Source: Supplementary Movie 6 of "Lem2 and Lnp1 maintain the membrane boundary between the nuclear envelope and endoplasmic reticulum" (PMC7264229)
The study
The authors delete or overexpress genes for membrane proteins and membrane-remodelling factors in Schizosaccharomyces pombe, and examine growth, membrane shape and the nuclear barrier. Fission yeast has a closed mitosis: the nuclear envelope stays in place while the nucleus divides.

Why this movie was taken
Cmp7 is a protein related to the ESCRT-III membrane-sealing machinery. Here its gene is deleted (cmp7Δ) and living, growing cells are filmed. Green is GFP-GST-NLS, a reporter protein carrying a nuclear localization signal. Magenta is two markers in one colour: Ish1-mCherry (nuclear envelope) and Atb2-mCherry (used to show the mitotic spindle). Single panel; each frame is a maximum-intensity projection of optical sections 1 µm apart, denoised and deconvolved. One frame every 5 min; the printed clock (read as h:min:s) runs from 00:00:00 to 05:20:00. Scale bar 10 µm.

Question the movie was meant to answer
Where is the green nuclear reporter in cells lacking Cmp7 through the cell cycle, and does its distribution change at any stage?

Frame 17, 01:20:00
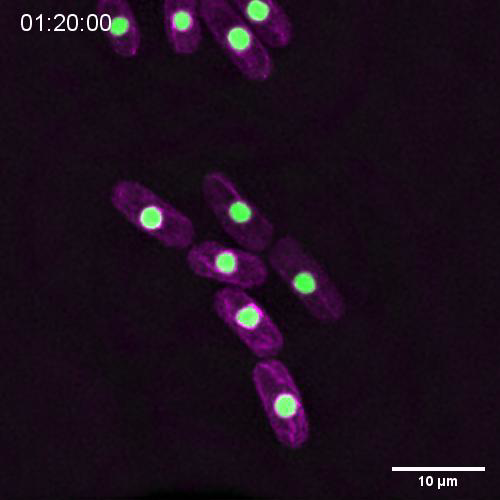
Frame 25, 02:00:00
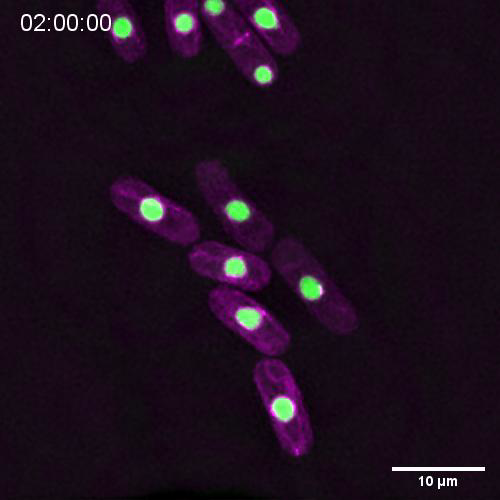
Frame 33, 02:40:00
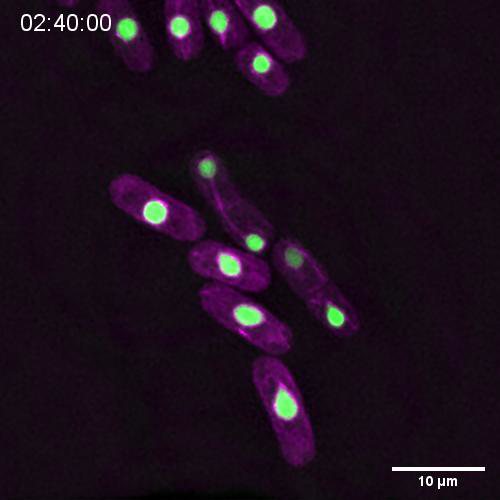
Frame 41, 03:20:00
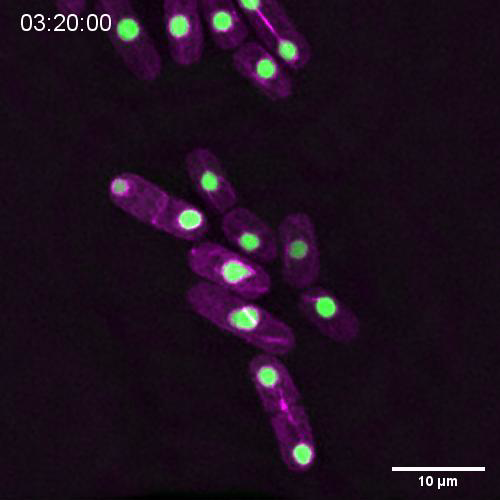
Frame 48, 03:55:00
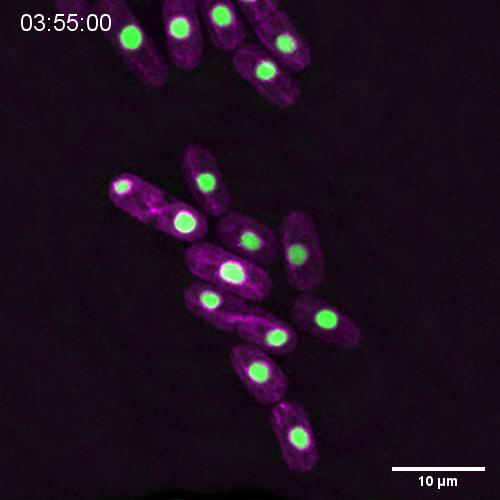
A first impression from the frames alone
One daughter leaks while its sister gains the lost reporter. Seen: one daughter is dimmer at frame 28 and dims further by frame 30, while the other brightens; a faint cytoplasmic haze fades by about frame 32. The notes found their summed signal nearly constant. Inference: before the cytoplasm is divided, an intact nucleus competes for and captures its leaky sister's NLS cargo, so a sealing defect in one nucleus becomes unequal inheritance of nuclear protein. If real cargo behaves likewise, two genetically identical sisters would begin life with different nuclear proteomes. One-sided failure also suggests that repair sites differ between daughters, for example old versus new spindle pole body or an unequally severed bridge.

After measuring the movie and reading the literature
A leaky nucleus may lose protein to its sister
In two dividing yeast cells with a defective membrane-sealing pathway, one daughter nucleus lost a nuclear reporter while its sister gained some, leaving the daughters unequal, but three or four other leaks of this kind showed no clear gain by the sister.

What the claim most needs is missing: nobody followed the molecules, and the movies give only clipped, processed projections at five-minute steps. The general form also fails its count. Six of 16 cmp7Δ and lem2Δ divisions show one daughter losing at least a fifth of its reporter, and only two of the six have a sister gain beyond the control range.

Fission yeast keep their nuclear envelope through mitosis, but holes must be sealed as the daughter nuclei part. If one seals late while both share a cytoplasm, the sister could import what was lost.

In the marked cmp7Δ cell the first reader's description holds. The upper nucleus falls from 41k to 26k units in 10 minutes while the lower climbs from 50k to 67k. Faint haze appears between them and fades by frame 34. Neighbouring nuclei barely change. The lower nucleus becomes both larger and brighter, and clipping hides part of its gain. The imbalance lasts about an hour.

One lem2Δ cell is more striking: one daughter falls from 42k to 5k and settles near 13k, while its sister jumps from 40k to 59k and stays there. In ten wild-type and lnp1Δ pairs the brighter nucleus holds 50-57%, and none loses more than 15%.

The contrary cases matter. Three leaks have no clear sister gain, and one of those nuclei refills in five minutes. A fourth sister rises by 20%, which one wild-type nucleus does too. Two mutant nuclei rise by 24-28% with no donor, so the focal gain of 31% stands out only moderately; its share of the pair, 70%, stands out more. Projected sums are not conserved even in wild type, so the steady total is weak support. In one cmp7Δ cell both daughters start dim and recover, so the gaining sister may be recapturing some of its own loss.

What is seen is reciprocal change in two cells. Transfer through the cytoplasm is inferred, at about 75% for the focal cell. The hole's position, spindle-pole-body age and the fate of native proteins are untested.

The paper reports "a slight leakage" at the end of mitosis in cmp7Δ and shows unequal daughters in the double mutant without comment (Fig. 2). It does not pair sisters. Limited searches of open papers found failed sealing, but no sister gaining the lost protein. Nuclear import predicts this outcome, so the interest lies in the lasting inequality.

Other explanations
1. Both daughters leak and recover at different speeds (about 15% as the main account; probably contributes). cmp7Δ f43 starts dim in both (46k and 57k from a 120k parent) and recovers to 60k and 63k; rises of 15-28% without a donor are seen elsewhere. Against as sole cause: the focal sister reaches 1.44 of half the parent, above the control maximum of 1.27, as its sibling falls.

2. Focus, compaction or brightness artefact (about 5%). Against: area and brightness rise together, the dim state lasts an hour, neighbours are stable. For: only projected, deconvolved, 8-bit compressed images, with 1 µm sections.

3. Flow through the nuclear bridge (about 4%). A connection is visible at frame 28 but most gain comes at frames 29-30, when none is seen.

4. Unequal nuclear volume or new synthesis (about 1% for the focal cell). Daughters have similar areas at frame 28 and the gain is abrupt. Unequal division does explain much of the imbalance in the cmp7Δ pair at frame 39 (92k against 46k at the outset).

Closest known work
Nearest opened: PMC7264229 (the source). Same strain and reporter; slight cmp7Δ leakage at the end of mitosis and unequal daughter traces in lem2Δlnp1Δ. Left as new: paired sister sums in cmp7Δ and lem2Δ, with a sister gain in 2 of 6 one-sided losses.
- PMC12889549 (opened at the passages found; S. japonicus): GFP-NLS integrity scored nucleus by nucleus in cmp7Δ binucleate cells. Same kind of failure after mitosis; snapshots, other species, no sister gain in the passages read.
- PMC11253665 (opened at the passages found; S. pombe Bqt4/Lem2): GFP-GST-NLS leakage scored per cell, not per sister pair.
- PMC6478680 (keyword search only, no match): Lem2, Lnp1 and nuclear size.
- PMC13169360 (abstract only): Cmp7-dependent Alx1 recruitment to a mitotic envelope hole in S. pombe.
- PMC8491657 (abstract only): fly neural stem cells make unequal sibling nuclei by a programmed route.

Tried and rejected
- Global brightness flicker as the cause: rejected.
- Saturation or compaction as the cause of the gain: rejected.
- Sister capture as a rule: rejected, 2 of 6.
- The lem2Δ pair at frame 40 as a repeat: withdrawn; its 1.20x gain equals the WT maximum.
- Constant sum as proof of transfer: weakened; projected sums are not conserved in WT.
- Confined to cmp7Δ: rejected; lem2Δ has the stronger case.
- lnp1Δ division at frame 28 (36 to 26 to 36k) left out of the 10 controls: the drop comes with a shrinking segmented area next to the scale-bar mask. It is not evidence of a leak, but the exclusion is mine.
- lnp1Δ division at frame 57 and pairs cut by the image edge or by tracking were also not scored.
- Top-left cmp7Δ pair (frames 54-65): the lower daughter dims by eye near frame 61; not measured, as the sister is at the image edge.
- Double-mutant movies: tracking unreliable, not scored.

